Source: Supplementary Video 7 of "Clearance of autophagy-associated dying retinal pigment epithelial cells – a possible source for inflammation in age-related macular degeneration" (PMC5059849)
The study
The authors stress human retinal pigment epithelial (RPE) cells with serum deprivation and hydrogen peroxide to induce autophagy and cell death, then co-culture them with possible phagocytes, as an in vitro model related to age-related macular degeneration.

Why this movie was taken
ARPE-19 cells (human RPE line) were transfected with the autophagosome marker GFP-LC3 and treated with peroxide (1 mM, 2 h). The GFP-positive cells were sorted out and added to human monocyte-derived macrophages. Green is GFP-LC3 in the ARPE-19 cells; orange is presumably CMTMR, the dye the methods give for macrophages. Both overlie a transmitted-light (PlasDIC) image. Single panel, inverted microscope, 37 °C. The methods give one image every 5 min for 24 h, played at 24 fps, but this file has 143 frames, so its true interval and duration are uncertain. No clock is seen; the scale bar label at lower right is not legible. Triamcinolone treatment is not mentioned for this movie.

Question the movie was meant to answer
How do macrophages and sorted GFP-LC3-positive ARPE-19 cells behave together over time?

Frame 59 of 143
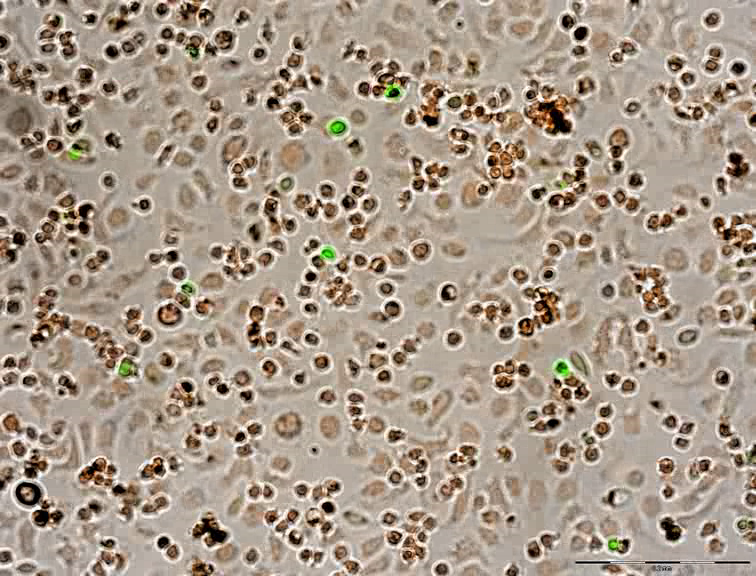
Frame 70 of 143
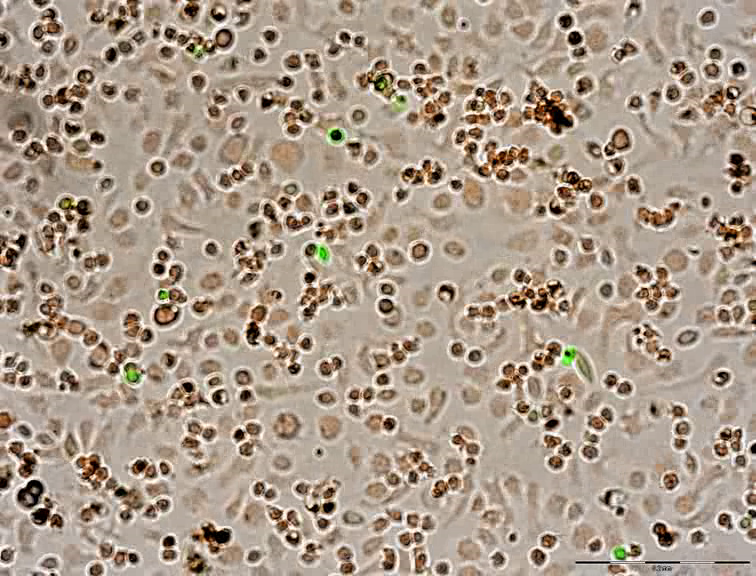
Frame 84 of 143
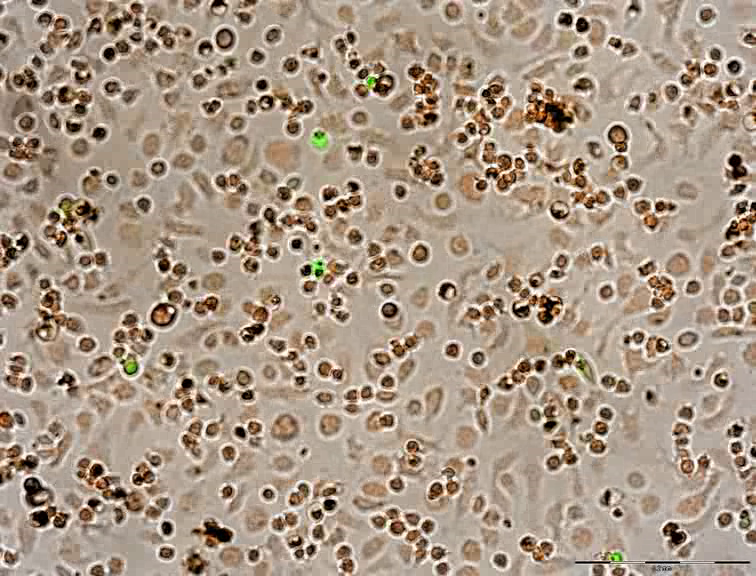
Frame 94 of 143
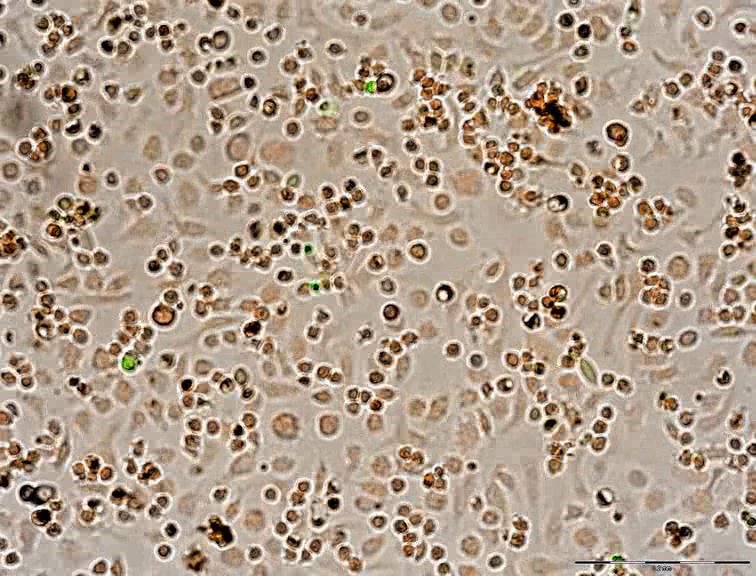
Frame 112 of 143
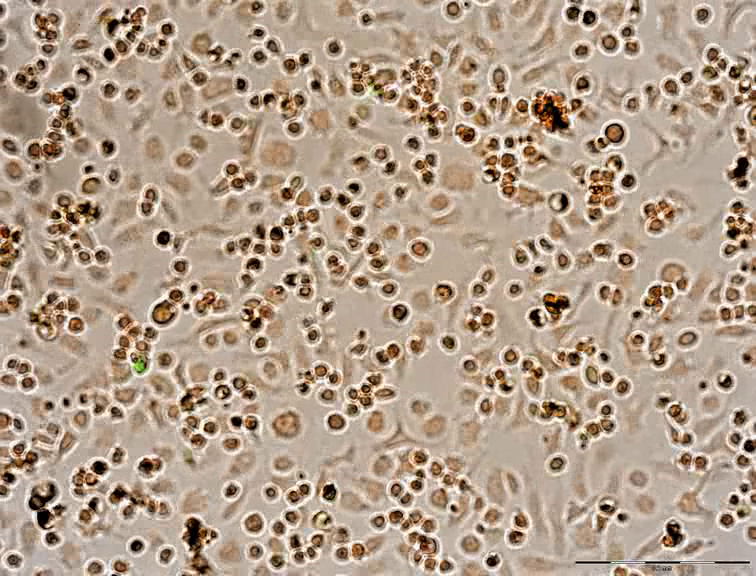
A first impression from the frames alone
One target's GFP-LC3 is split between two dark, mobile cells that move apart. Seen: the cell elongates, trails a thin labelled strand at about 78, fragments at 82-86, and by 90-94 the signal sits on two separate dark round cells that move apart before each loses it. Inference: this is the clearest candidate for two effectors sharing one target, by nibbling (trogocytosis), by carrying surface-bound fragments, or by two cells lying within one target that leave coated in its remnants. Cytosolic fragments would need to be enclosed in membrane to travel this way. Two apoptotic bodies with dark cores are the main alternative.

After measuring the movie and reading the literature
A dying eye cell breaks into two fragments
In one of 14 labelled cells followed, the green signal that seemed to be shared by two dark cells is best explained by a single dying retinal cell that blebs, shrinks and breaks into two dense green pieces, which drift apart and fade about ten frames from each other.

The event is real, but it is one event, and its two dark carriers are probably pieces of the target rather than two effectors. No death marker, membrane dye or depth information is available, so apoptosis and uptake remain untested.

One bright GFP-LC3 ARPE-19 cell can be followed from frame 1 to 107. From about frame 73 it lengthens and moves down, leaving a faint strand. At 80 it is a small round cell with a ring-like centre; at 81-82 its outline breaks into blebs; at 83 it is one compact dark green body; from 84 it is two unequal bodies. Brightness alone shows this, although the colour is too coarsely compressed to place green within or around each core. The pieces are about 17 pixels apart at 90 and 43 at 95. The lower loses its signal between 97 and 98, the upper after 107.

The first reader's own refutation test was whether both bodies arise within the target. They appear to. One core of 50 pixels at 83 becomes two of 6 and 36 at 84, while the larger dark neighbours stay outside. The upper piece is smaller than nearby dark cells (median 23 against 61 and 86 pixels) and moves no faster than the quieter of them.

Three measurements speak against a simple account. A small free dark body leaves its spot just above the pair at 86 as the upper core grows from 8 to 20 pixels. Summed green rises again from 83 to 84. And the clean split occurs in 1 of 14 tracked targets here and 0 of 22 in Video 5; three other automatic hits failed inspection. What does recur is the earlier stage: another target here condenses without splitting, and one in Video 5 blebs and then condenses. Other targets balloon instead, matching the mixed death modes in the paper.

The fate of each piece is open. The lower one touches a brown-tinted round cell before it disappears, which could be uptake, bursting or leakage.

The paper uses this movie for an engulfment rate, and the figure for this experiment plots percentages. Disassembly of dying cells into fragments is established, and several macrophages clearing one fragmenting corpse is reported in Drosophila. What remains new is only the cell pairing, in a single case. I rate it ordinary and of low interest.

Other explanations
1. Two effectors nibble or share one intact target (about 8%). For: round cells touch it throughout. Against: one dark green body precedes the pair, and the upper piece is much smaller than neighbouring cells.
2. A pre-existing small dark body joins and becomes the upper piece (about 8%). For: the free 13-15 px body at (316-318,245-247) in 84-85 is gone at 86 while the upper core grows. Against: the upper green core is already separate from it at 84-85, and a small dark dot appears near (300,227) at 86; identity across the gap is unproved.
3. Two cells hidden within the target and exposed by its rupture (about 4%). Against: one small ring at 79-80 and one body at 83. Not excluded without depth information.
4. Mitosis (about 2%). For: rounding, then two bodies. Against: blebbing, unequal small dense products, later loss.
5. Overlay or compression artefact (about 3%). The two bodies are also present in brightness alone.
General fading exists, as green pixels decline through the movie, but does not explain one piece vanishing at 98 while the other persists.

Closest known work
Nearest opened: PMC7612538 (passages), in Drosophila embryos: multiple macrophages were often required to clear a single fragmenting apoptotic corpse. Same: one corpse in pieces. Differs: in vivo, with death and acid reporters; uptake by two cells is not shown here.
PMC4490561 (passages opened): time-lapse of blebbing followed by disassembly into apoptotic bodies in monocytes; fragmentation called a morphologic hallmark of apoptosis; A431 epithelial cells also treated. Differs: no phagocyte co-culture in the passages read; beaded strands not seen here.
PMC6412543 (searched within): later RPE clearance study; the words used found nothing on fragments.
PMC8850298 (abstract only): trogocytosis review, defined as contact between living cells.
Left as new: only that the target is a GFP-LC3 ARPE-19 cell among human macrophages, in one event.

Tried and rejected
Searched automatically for second green objects arising beside a tracked one: the search recovers the known split at 90 and gives two other hits here and one in Video 5. On inspection, (185,293) is two adjacent green cells from frame 1, (77,150) is one condensing cell that shifts, and the Video 5 hit is a bright green patch beside a dark core. The target near (385,93) deforms and sheds a green patch at 62-72 beside a vacuolated cell; too crowded to call. A double-lobed Video 5 object separates at about 28-35 but looks double from the start. A check panel A and a check panel D missed the intended target; checks gave no result.

